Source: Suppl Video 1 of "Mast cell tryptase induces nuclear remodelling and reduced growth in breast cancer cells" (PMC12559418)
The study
The authors add human mast cell tryptase, a protease stored in mast cell granules, to cultured human breast cancer cells and test what it does to them. The main line is Hs578T, a triple-negative breast cancer line that grows attached to the dish.

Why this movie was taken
It is one of two time-lapse movies made to follow cells cultured with or without 50 nM tryptase labelled with Alexa-488 (a green dye). The caption does not say which condition this file shows; it may be the untreated control. The two frames seen are grey transmitted-light images of one field, with no obvious green signal, labels, clock or scale bar. The methods describe combined bright-field and fluorescent images every 2 min for 30 min, starting after 1 h of incubation, but this file has 103 frames, so its interval and duration are uncertain.

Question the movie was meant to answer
How do the cells look and behave over time in this condition, and is any labelled tryptase seen with them, where and when?

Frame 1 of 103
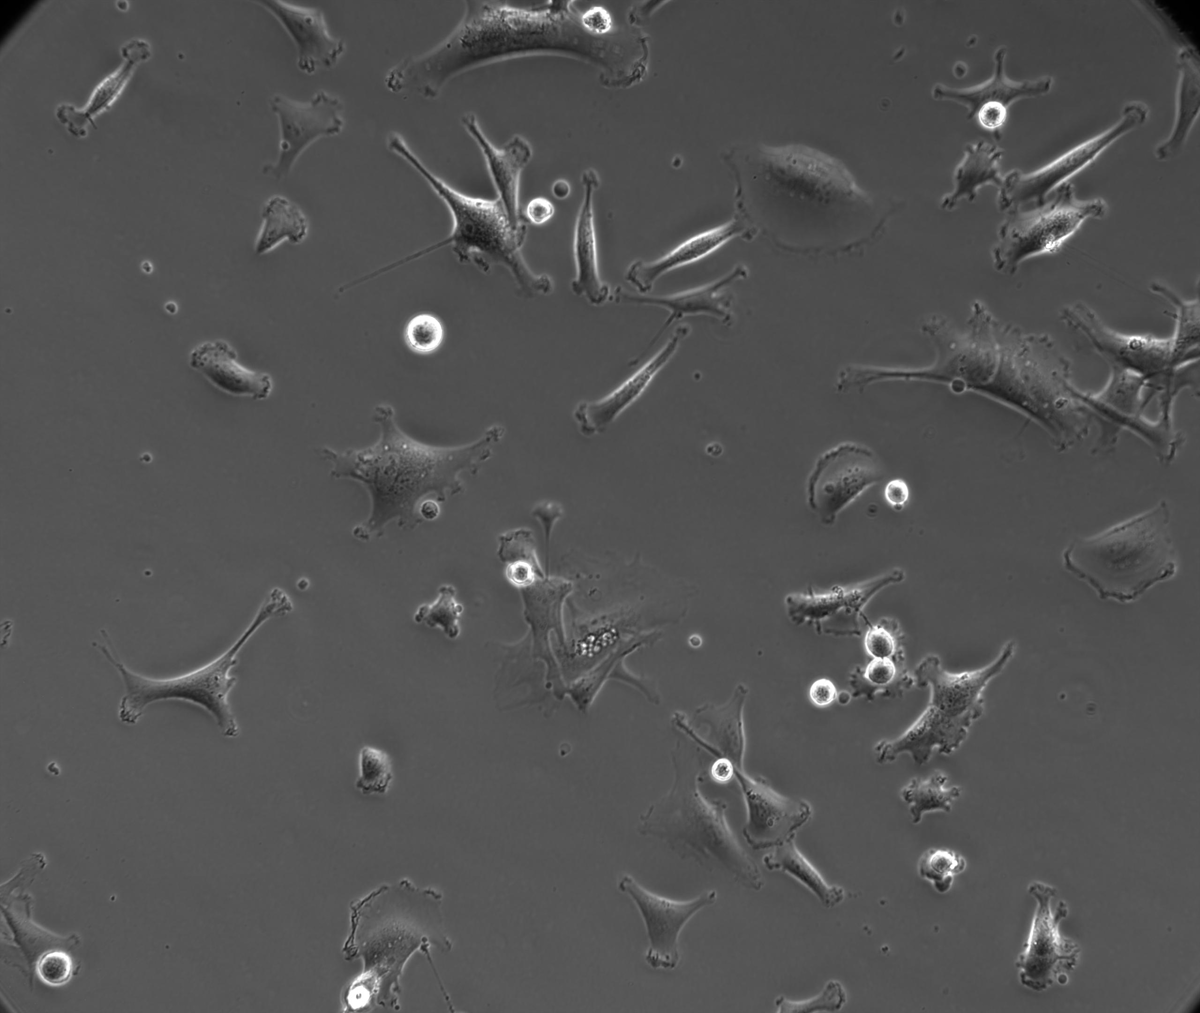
These are human breast cancer cells, probably Hs578T, a triple-negative line with a mesenchymal character: cells that hold the dish through integrin adhesions and crawl singly rather than forming an epithelial sheet. In such cells, actin polymerisation pushes out a thin lamellipodium, new adhesions anchor it, and myosin contraction pulls the rear forward. Tryptase, a trypsin-like serine protease released from mast cell granules, could cut matrix or surface proteins, activate the receptor PAR2, or be taken up, so the experiment asks whether it binds or enters the cells and changes their adhesion, shape or survival.

At the start, most cells are attached and polarised. Many are spindle-shaped or stretched between several adhesive tips, a few are broad and flat, and one crescent-shaped cell has a ruffled, curved front, the form of a crawling cell. Long thin tails suggest rears that have stayed stuck while the body moved. A minority are round and phase-bright, so thick and poorly spread; they could be dividing, loosely attached or dying, and only their later behaviour can tell. One flat cell holds a cluster of refractile vesicles of unknown content. No labelled tryptase is evident, which fits an untreated control but does not prove it.

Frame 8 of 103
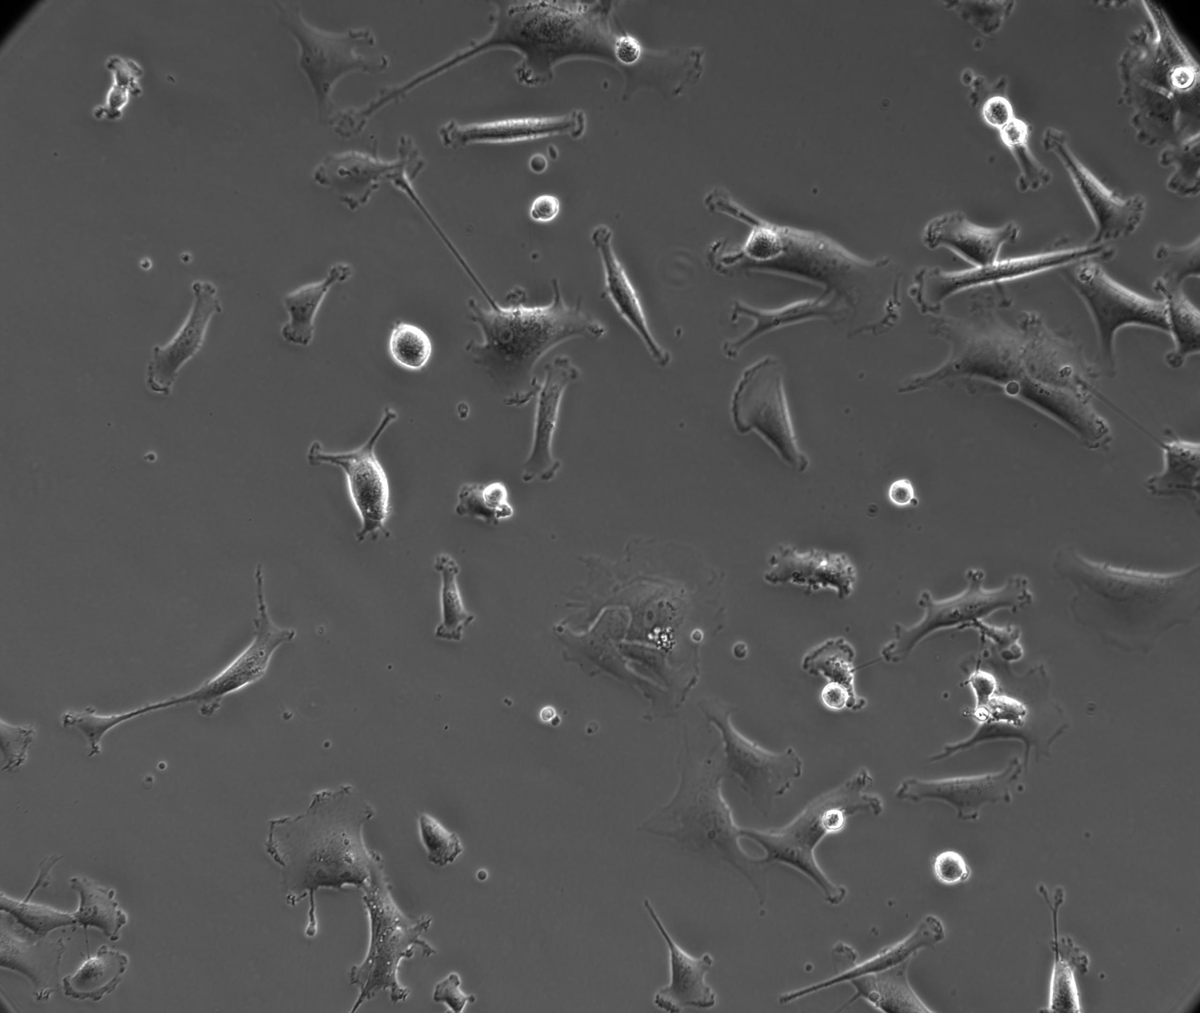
The cells are crawling and dividing actively, so adhesion, contraction and the cell cycle are all working. A spindle cell near the upper left edge draws in its ends, is round from frame 3, becomes a doublet at frame 7, and by frame 8 is two small cells beginning to spread. This is a division: adhesions loosen and the cortex stiffens for mitosis, then the daughters reattach. A sphere at the lower left corner has already cleaved by frame 3, with two daughters spread apart by frame 7, and a cell on the right that rounds from frame 4 is probably cleaving at frame 7. Rounding to cleavage takes about four frames in the upper left cell; HeLa mitosis lasts a median of about 52 min (PMC3180452), so frames are probably around 10 min apart, not 2 min.

Elsewhere, two neighbours in the upper centre move apart, drawing out a thin strand that is gone by frame 7, probably through release of the trailing adhesion under myosin tension.

Rounding is not one fate: the large round cell puts out short protrusions, then rounds again without dividing. At upper right a flat cell rounds up at frame 5 against an older round body, imitating a doublet. The vesicle-filled cell keeps its cluster, and no labelled tryptase is evident.

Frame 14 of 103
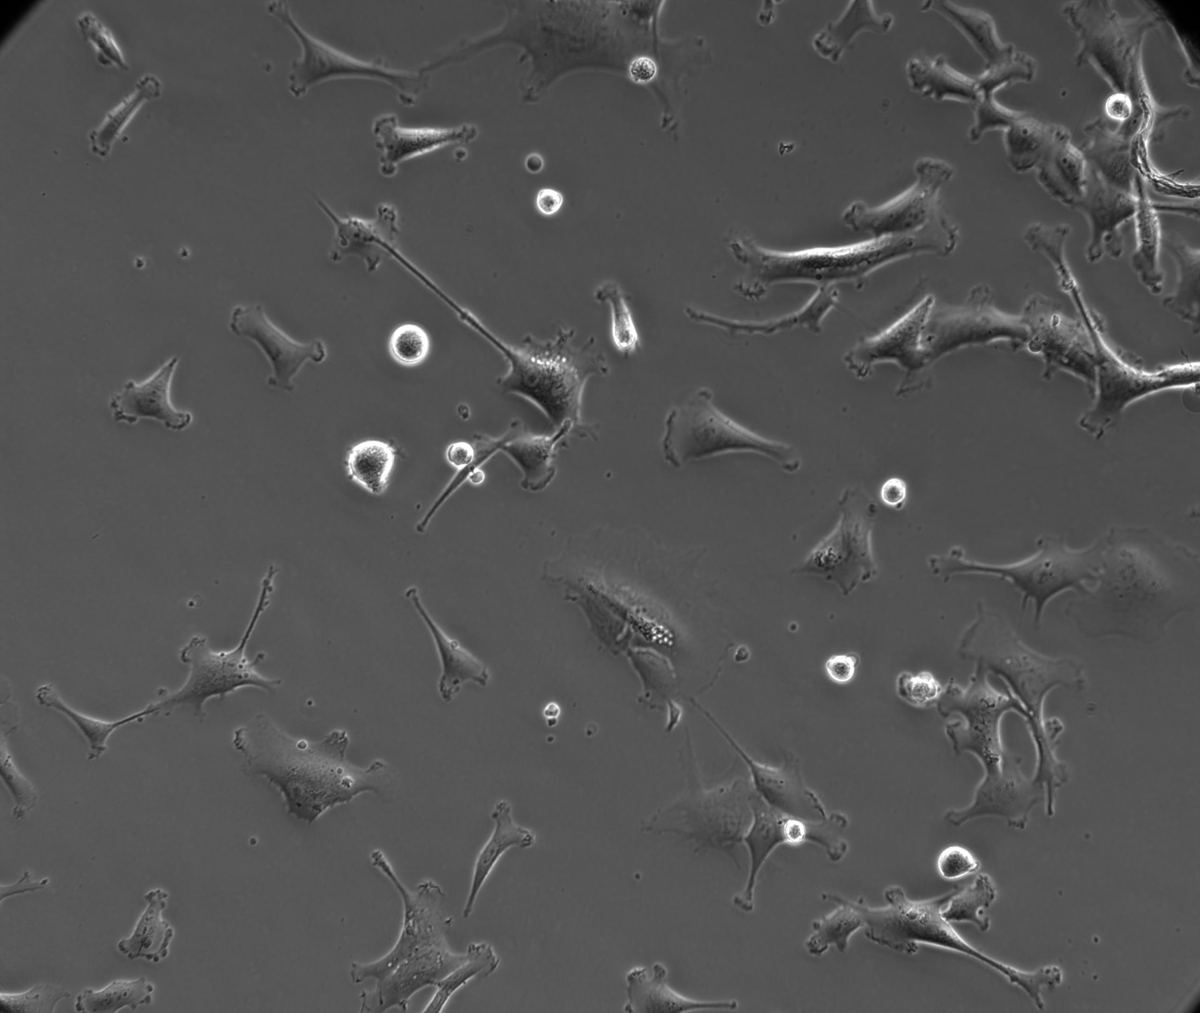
Division is now completing and the daughters are turning back into migratory cells. The pair near the upper left edge pulls apart, joined only by a thin bridge at frame 10. It is separate by frame 11, and both daughters are spindle-shaped by frame 14. The bright doublet at upper right is not a sister pair: a flat cell had rounded against an older round body. At frame 10 it becomes three bodies, probably because the newly rounded cell has cleaved, and all have flattened by frame 13.

Adhesion and contraction work in cycles. A spindle cell in the upper centre stretches until frame 12, shortens sharply within one frame, then fans out, as expected when myosin tension tears one end free. The crescent cell compacts, turns and rebuilds a broad front with a trailing tail. The long tether at upper left-centre persists and thickens, so not every strand is quickly lost.

A branched cell at left-centre retracts its arms and stays round from frame 11; mitosis and detachment both remain possible. The large round cell nearby still has not divided, making ordinary mitosis less likely. A rough, contracted cell right of centre flattens again, so contraction can be reversible. No labelled tryptase is evident.

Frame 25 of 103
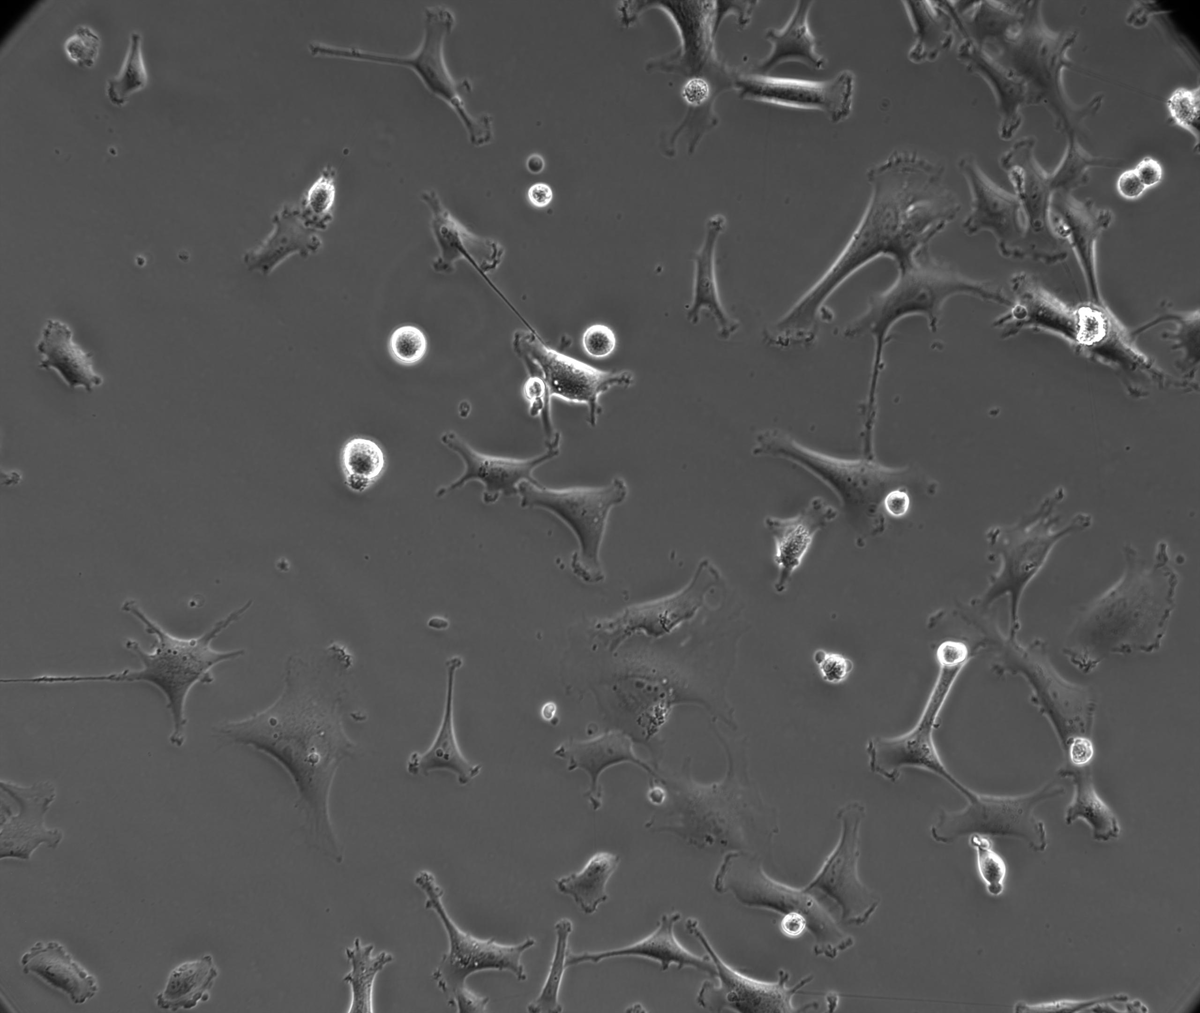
The population keeps cycling and crawling, and another division gives a reference for judging round cells. In the upper-right group, a contracted cell rounds fully by frame 20, is still a sphere at frame 23 and is a tight doublet at frame 24, as expected when the cytokinetic ring cleaves a mitotic cell. Its round phase of about four frames matches the upper left division. By contrast, the two round cells at left-centre have stayed round far longer without cleaving, one of them now with a small lobe. That makes ordinary mitosis unlikely, leaving mitotic delay, failed adhesion or death. A cell in the upper centre has been a smooth sphere only since frame 24, so its fate is open.

In the right half, one cell crawls away from a flat neighbour from frame 16 onward and draws out a strand that still joins them, probably a contact or rear adhesion outlasting the traction. The older upper-left tether has thinned, and its larger cell contracts at frame 23, then re-extends. A rough, bright body appears on the upper-right cluster by frame 23, possibly a dying cell. No labelled tryptase is evident.

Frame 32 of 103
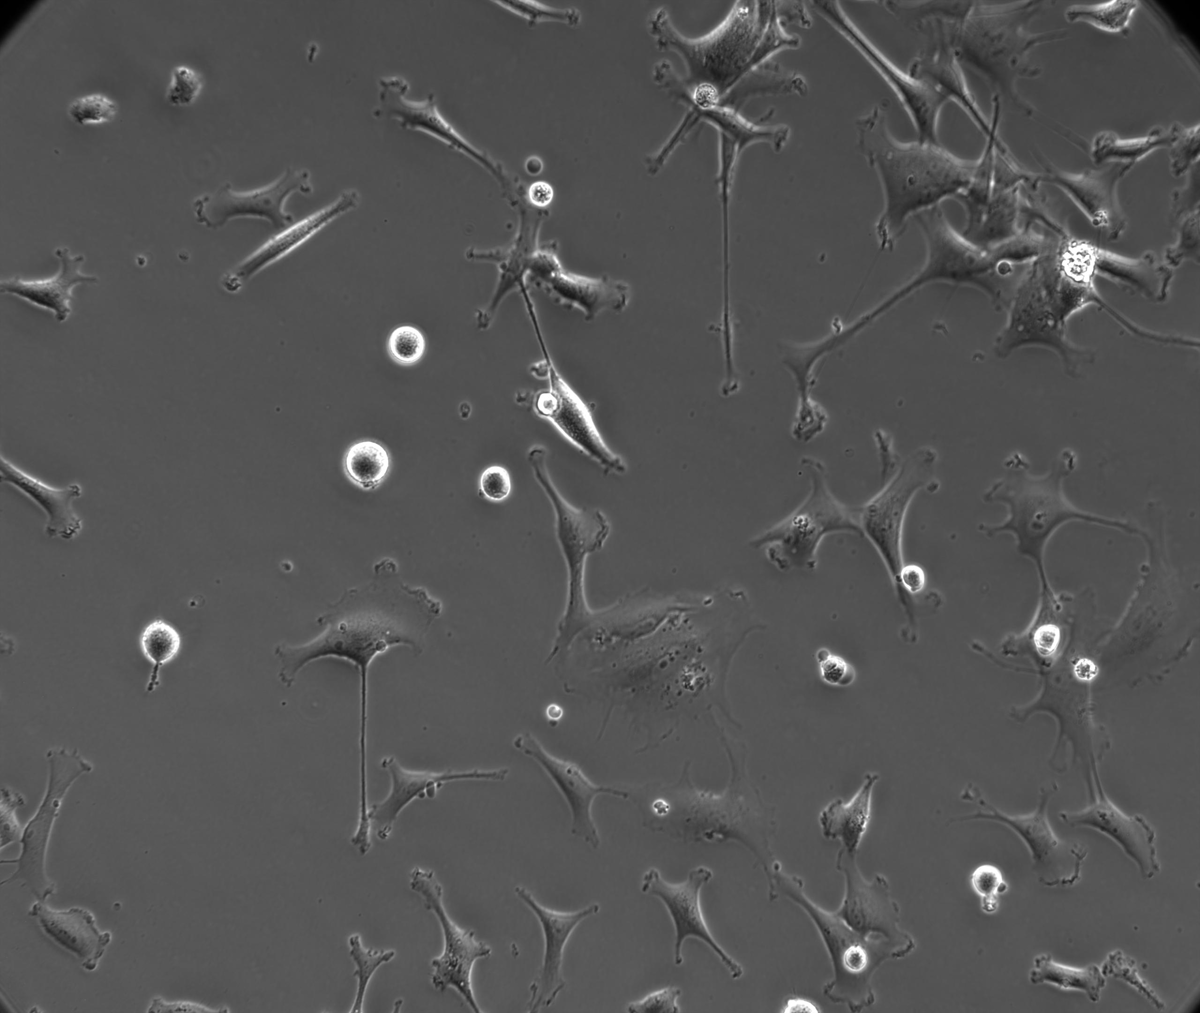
The cells are still entering and leaving the round state while crawling continues, and some of the open cases are now resolving. The pair from the cleavage seen earlier in the upper-right group flattens and regains processes, so those daughters have re-adhered. The newly rounded cell in the upper centre is two-lobed at frame 30 and respreading by frame 32, which suggests division, though its neighbours hide whether there are two daughters. The star-shaped cell at left withdraws its long arm, becomes spindle-shaped at frame 31 and is a sphere with a short retraction fibre at frame 32. Another cell near the centre rounds by frame 29; both could be entering mitosis or losing adhesion. The two long-round cells still do not cleave.

Motility shows strong polarity: a flat cell at lower left builds a broad leading lamella and thins its rear into a long, anchored tail. The strand between the right-hand cells comes free by frame 27 and is later resorbed, as a released adhesion would allow. The rough body on the upper-right cluster stays unspread, and no labelled tryptase is evident.

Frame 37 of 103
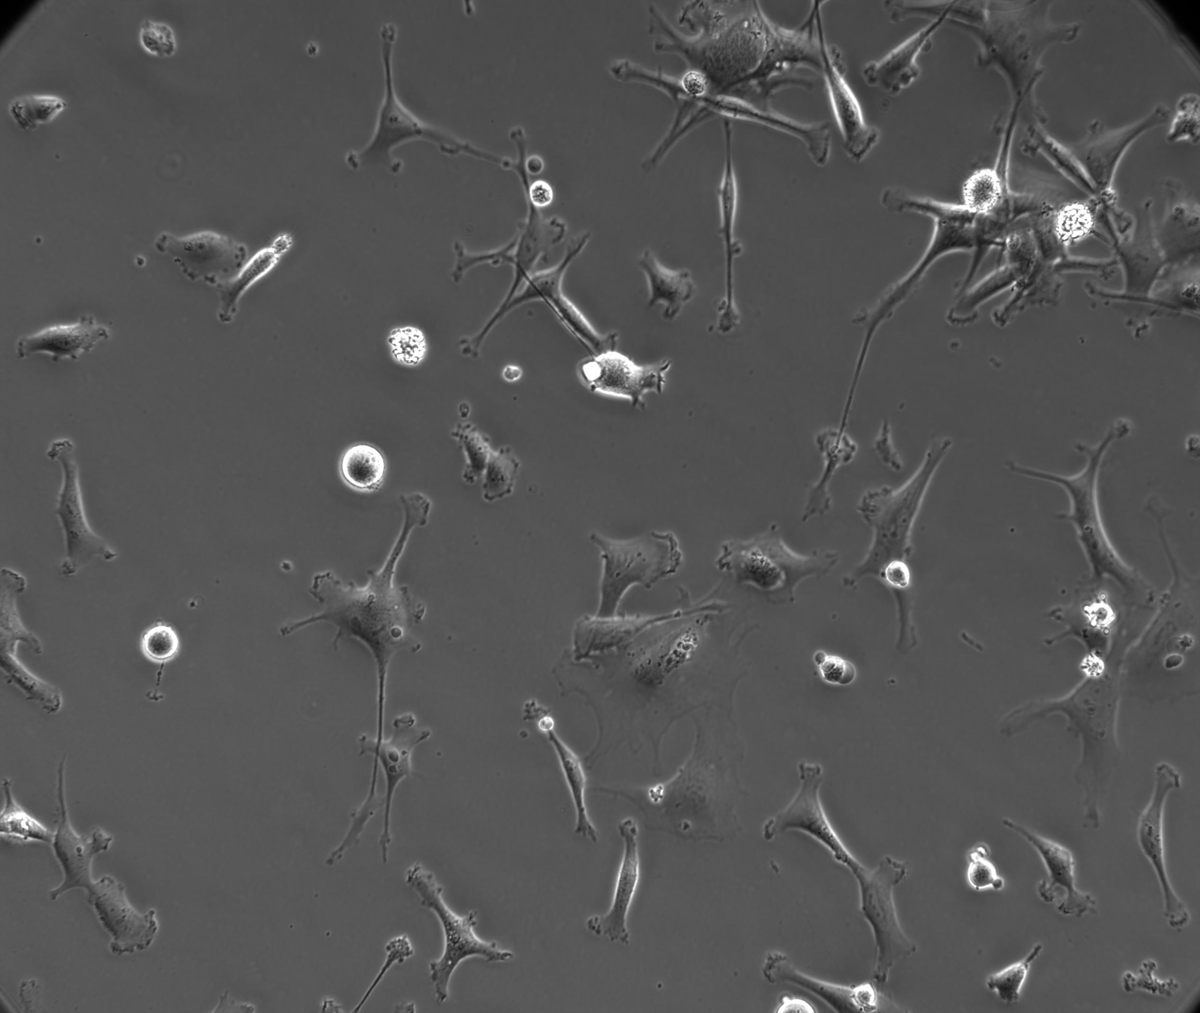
The round cells are now sorting into different fates. The cell near the centre that rounded by frame 29 cleaves at frame 33, and by frame 37 two small daughters are flattening side by side, so it was in mitosis and its progeny can still re-adhere. One of the two long-round cells at left-centre, smooth until frame 35, abruptly becomes rough and lobulated at frame 36 and stays so. Without cleavage, this suggests blebbing during apoptosis, as caspases cleave ROCK1 and drive cortical contraction, though no death marker confirms it. Its larger companion remains smooth and undivided, and the former star-shaped cell is still round.

In the upper-right cluster, a spread cell contracts at frame 36 and is round by frame 37, its fate open. Crawling continues: the lower-left cell replaces its broad lamella with narrower arms, probably redirecting protrusion while its tail stays anchored. No labelled tryptase is evident, so these possible deaths cannot be tied to it.

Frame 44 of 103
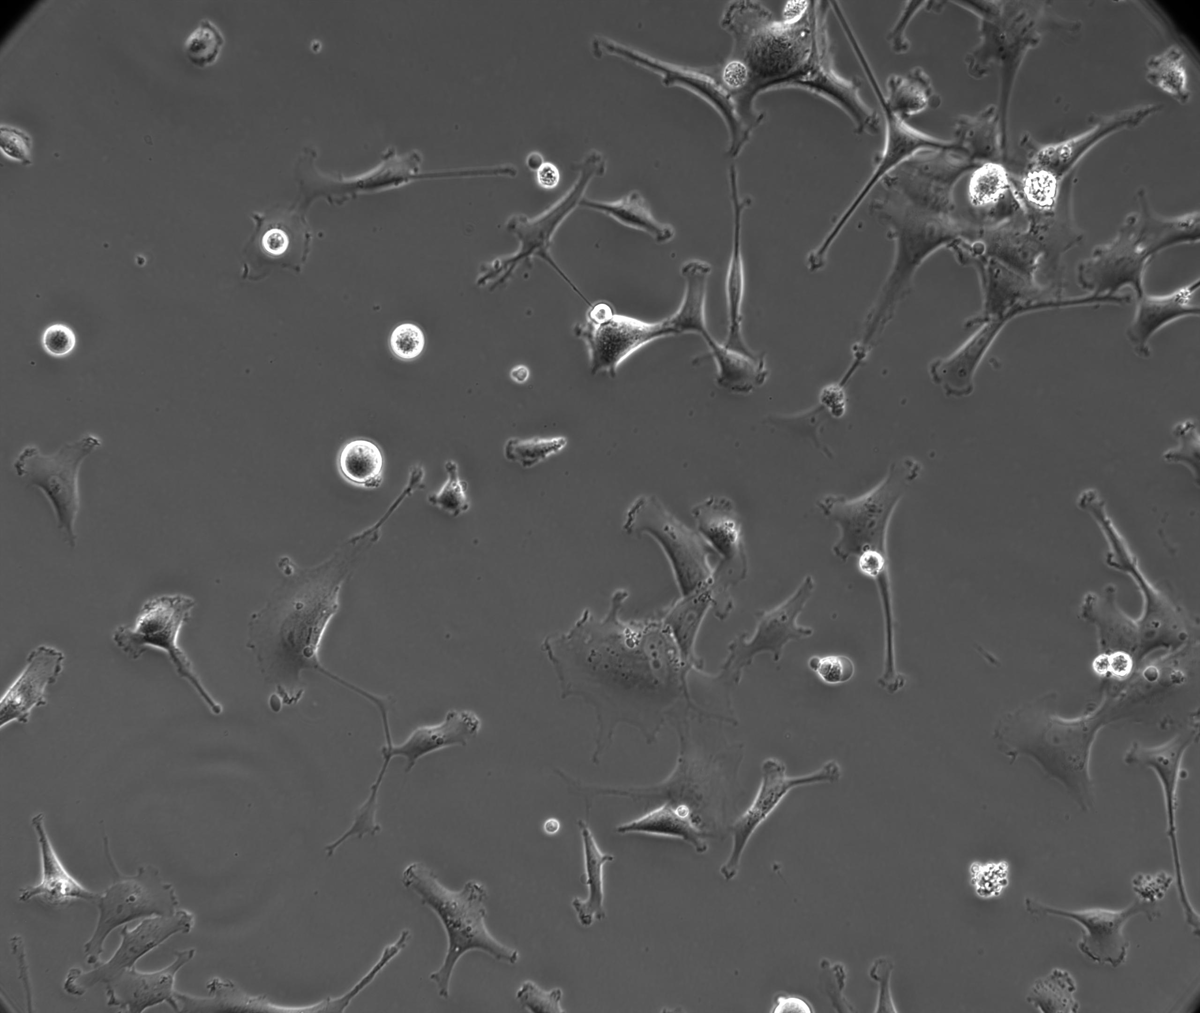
Mitosis continues, and this interval resolves some round cells while reopening one possible death. The former star-shaped cell at left becomes a doublet at frame 38, so its rounding was mitotic. It starts respreading by frame 41 and is a fan with a tail by frame 44, but only one body is clear: the daughters may overlap, or cytokinesis may have failed. The central pair of daughters regains polarity and crawls apart, so proliferation yields motile progeny here.

The smaller long-round cell, rough at frame 36, is smooth again by frame 41. This weakens my apoptosis reading: its blebbing was transient, though a dying cell can also stop blebbing. A lobed cell at lower right instead becomes a rough cluster of blebs by frame 43, a stronger candidate for apoptosis. The round cell in the upper-right cluster turns rough without cleaving.

Two more spindle cells at upper left round up by frame 41, one beside or over a flat neighbour, and their fates are open. No labelled tryptase is evident.

